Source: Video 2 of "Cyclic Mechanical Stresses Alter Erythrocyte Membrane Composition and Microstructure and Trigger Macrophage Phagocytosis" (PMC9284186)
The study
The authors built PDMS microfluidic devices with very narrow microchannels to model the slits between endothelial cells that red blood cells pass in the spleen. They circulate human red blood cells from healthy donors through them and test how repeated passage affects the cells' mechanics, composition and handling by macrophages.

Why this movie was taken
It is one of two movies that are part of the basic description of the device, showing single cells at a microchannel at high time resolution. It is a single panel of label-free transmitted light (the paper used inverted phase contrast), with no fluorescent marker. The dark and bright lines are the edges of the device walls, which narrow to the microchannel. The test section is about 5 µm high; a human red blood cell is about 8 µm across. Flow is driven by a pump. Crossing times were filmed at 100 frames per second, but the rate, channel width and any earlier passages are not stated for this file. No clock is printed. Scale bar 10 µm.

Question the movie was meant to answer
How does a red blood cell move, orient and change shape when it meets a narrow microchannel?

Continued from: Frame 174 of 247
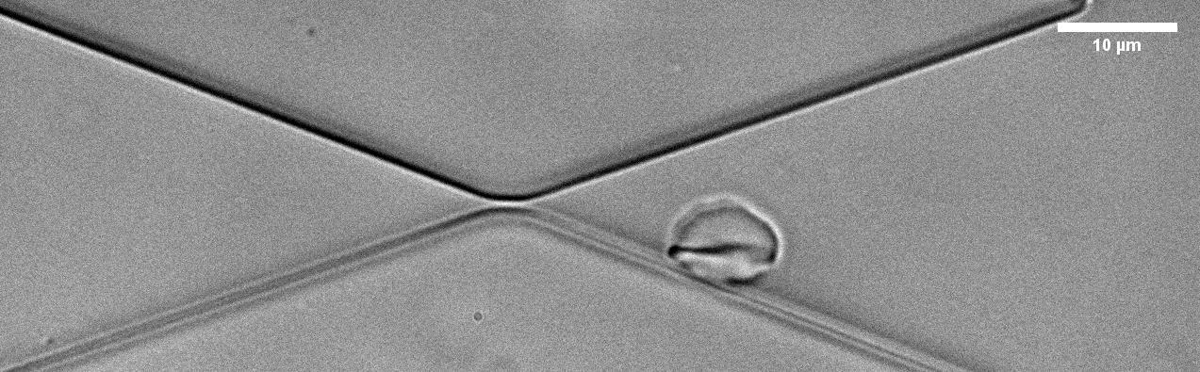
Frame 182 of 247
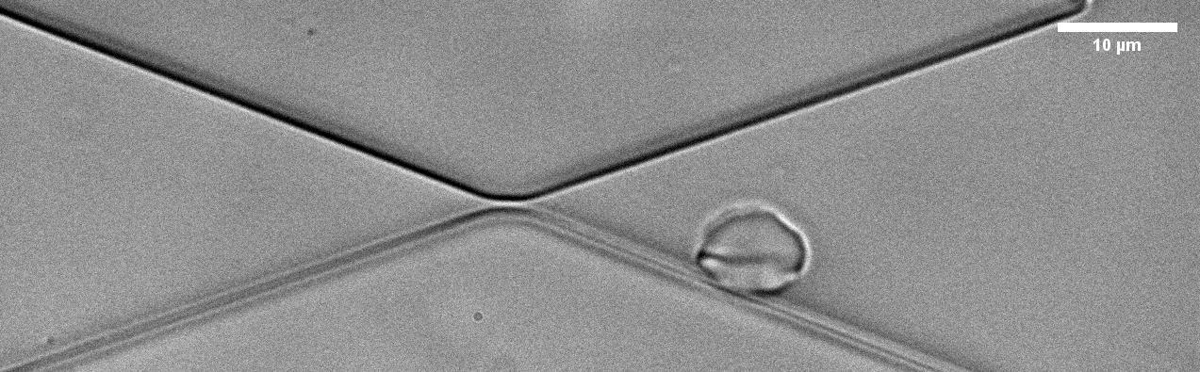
The red blood cell is now loosening its tightest remaining bend while its outline broadens only slowly. The crease pales along its length, and the dark rear knob shrinks to a small corner. The rim stays about as sharp as before, so a focus change is a weaker explanation than slack membrane flattening. This supports the front-to-back release suggested earlier.

Width rises only from about 6.1 to 6.4 µm, again mainly in the mid-channel lobe, while length hardly changes. Most membrane has probably already returned from the chamber depth, leaving the slower relaxation of the sharpest pleat. The notch where the wall-side lobe meets the front rim partly fills, but the upper front stays angular.

The cell advances steadily at about 0.3 µm per frame, and its crease tips a few degrees more toward the wall. This supports a slight turn, as expected from slower flow there, though uneven unfolding may contribute. About 0.4 s after release, if filmed at 100 frames per second, the disc is still not restored.

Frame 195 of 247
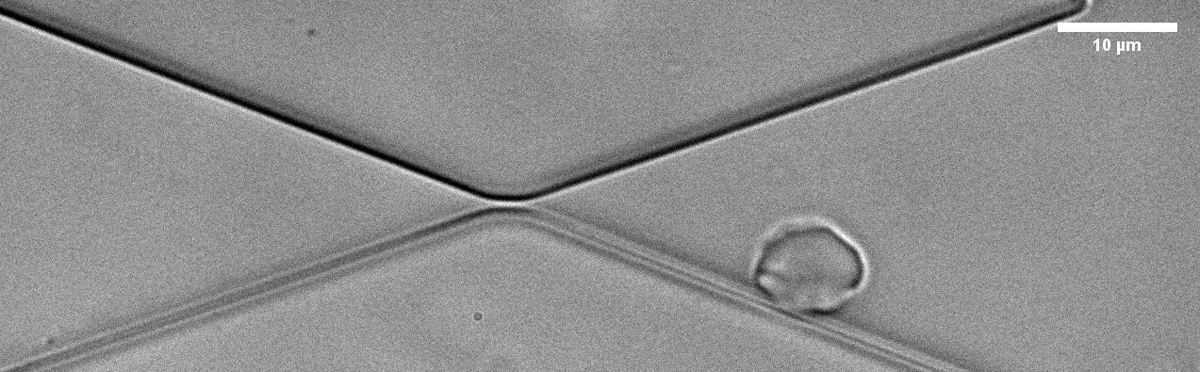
The red blood cell is losing the last of its lengthwise fold, so its two lobes are merging into one nearly continuous face. The crease fades mainly in the last few frames, first in its front and middle, leaving only a short stub at the former tail. The rim keeps its contrast, so slack membrane is probably flattening from front to back, though a slight tilt could still help hide the line.

Width grows only about 0.4 µm, to roughly 6.8 µm, at nearly unchanged length, and the notch on the wall-side front shallows further. Most area had already returned from the chamber depth; now mainly local curvature relaxes. The rear stub persists about 0.5 s after release, if filmed at 100 frames per second, so recovery is not quite complete.

The cell speeds up from about 0.27 to 0.4 µm per frame although the channel around it widens by about a quarter. A steady flow should have slowed it, so the pump-driven flow is probably rising again, although the cell's broader mid-channel side may also reach faster flow. Any further turn is too small to claim.

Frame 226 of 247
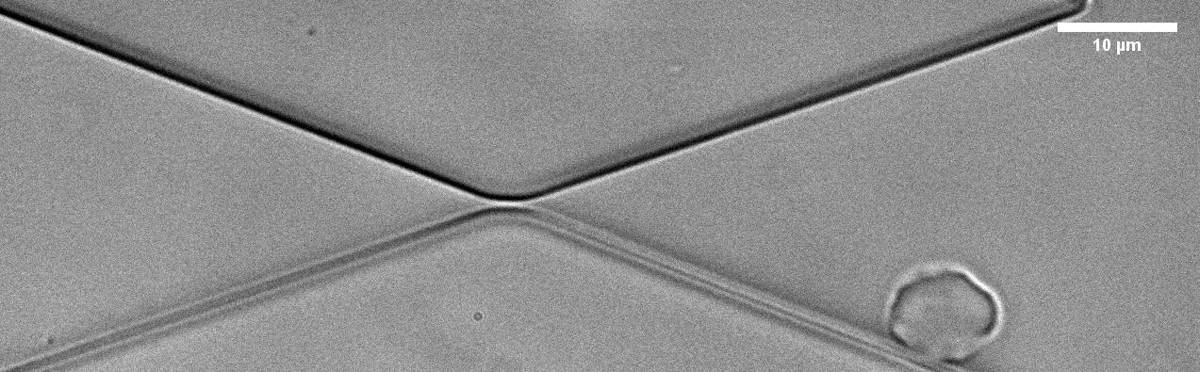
The red blood cell has lost its visible lengthwise fold, again presents one continuous face, and has regained its size from before the slit. The stub at the former tail fades over the first ten or so frames and that corner rounds off; little changes afterwards. The outline broadens to about 8.5 by 7.3 µm, essentially the 8.4 by 7.3 µm it had upstream, so the last slack membrane has probably flattened. In other work, a red cell ejected from a 4 µm pipette recovered fully in about 1 s with a time constant near 0.3 s (PMC8303182), which fits the roughly 0.6–0.8 s seen here if filmed at 100 frames per second.

The angled upper front persists, but it matches the flattened stretch this cell had before entry, in nearly the same place on the rim, so it need not be a trace of the passage. The pocket's curved inner line has not visibly returned, although a small step in the rim remains at the lower front, where the pocket had been.

The cell advances steadily at about 0.36 µm per frame, parallel to the wall. Its angular landmark keeps its bearing, so the cell is not turning in plane, and the slight turn suggested earlier has not continued. Fluid probably still lubricates the wall side.

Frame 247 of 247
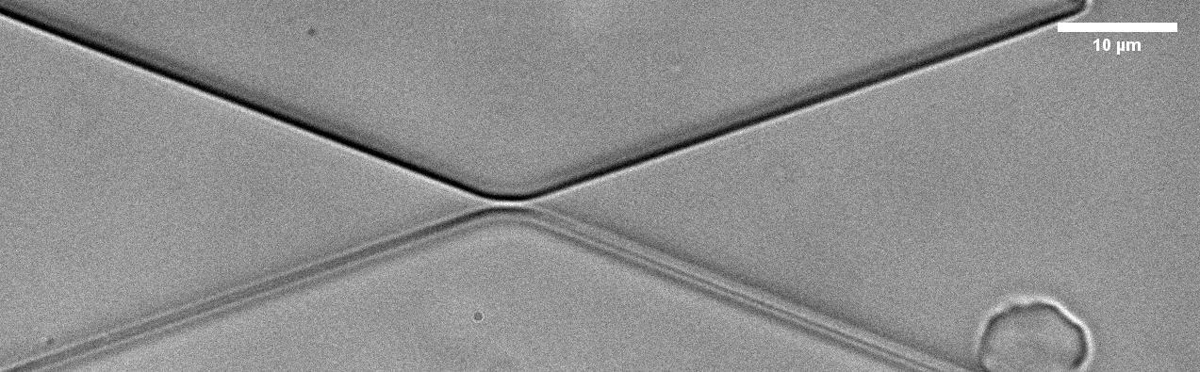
The red blood cell has reached a steady state: the flow carries it along the wall with no further visible change of shape. It advances at about 0.37 µm per frame with unchanged length, and its angled upper front keeps its outline and bearing, so it is neither turning in plane nor rounding up further about 1 s after release, if filmed at 100 frames per second. The lower side leaves the field, so width can no longer be judged. The fold does not reappear, which suggests it was reversible. The remaining angularity resembles the cell's own outline before entry, so nothing here requires lasting damage; subtler effects of one passage could not be seen at this resolution.

The flow driving the cell was probably not steady. About 30 µm upstream the cell moved only about 0.08 µm per frame, yet at least as far downstream, in a similar funnel and nearer a wall, it moves over four times faster. The pump-driven flow probably rose, though a different height in the chamber could contribute. The slowing and speeding near the slit therefore cannot be assigned to cell resistance alone.

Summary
A red blood cell has no motor, so pumped flow must push it through the slit. It can pass because it has spare membrane, an elastic spectrin network and fluid haemoglobin. Times assume 100 frames per second.

For about 1.05 s the cell rode down the funnel face-on and sped up. It turned about 20° in the plane of view, until its long axis lay along the flow and its pocket faced the slit, and it slimmed slightly, from 8.4 by 7.3 to 8.7 by 6.7 µm. From about 1.1 s its flanks lined up with the walls, and it slowed briefly as it plugged the mouth. It then narrowed far more than it lengthened while a crease grew along it, so it probably folded into the chamber depth. At 1.24 s it was a dumbbell, with contents apparently passing forward through the waist; the rear then ran in at about twice the front's speed. Passage from tip entry to tail exit took about 0.25 s.

A quick shortening at release was followed by slower widening as the crease faded, mostly by 2.05 s. Half of the lost width was back about 0.23 s after release, and the outline ended at about 8.5 by 7.3 µm, its size before entry, with a similar angular rim. No fragment was seen to detach. The flow probably varied, because the cell's speed did not follow the channel's width.

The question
The movie answers this largely for movement and outline. The cell arrives face-on near the midline, turning to line up with the flow (frames 1–106). It is shaped by the walls (110–114), enters tip first as a creased teardrop (118), threads through as a dumbbell (124–140), then broadens back to its original outline (148–226). Its pocket goes in first.

Three-dimensional shape is less certain. Folding into the depth is inferred from shrinking face-on area and the crease; tilt or rolling about the long axis cannot be fully excluded. Forces cannot be separated, since pressure and flow are unknown. One passage of one cell cannot show what is typical, although a second cell, in the companion movie, also creased lengthwise and passed as a dumbbell.

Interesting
1. The cell turned until a pocket present before entry faced the slit, and the crease then grew back from it (frames 1–118). A pre-existing dimple may set where the membrane folds. The companion cell, with a central dimple and no leading pocket, also creased lengthwise, so a pocket is not needed. Confidence is high for the turn, low for the pocket's role. Test: film many cells with pockets at different angles, and compare dimpled discs with spherocytes, using fast three-dimensional imaging.

2. Recovery seemed to have two stages: a quick shortening as the tail came free, then about 0.6 s of widening and unfolding from front to former tail (frames 136–205). Undoing a sharp pleat may be slower than spectrin recoil; reported time constants are about 0.1 s after stretching and 0.3 s after ejection from a pipette (PMC8303182). Confidence is moderate for the sequence, low for the cause. Test: stop the flow after exit, and vary membrane stiffness (diamide) and internal viscosity (osmolarity).

3. Size and angular rim came back nearly unchanged, but the pocket's inner line did not visibly return within about 1 s, leaving only a small step in the rim at that place (frames 1–10 against 200–227). The dimple may have flattened, or it may be hidden by tilt or focus. The similar rim suggests that the cell remembers where its features lie. Confidence is moderate for the recovered outline, low for the pocket. Test: track a membrane-bound bead and the same cell's shape over repeated passages, with uncompressed controls.

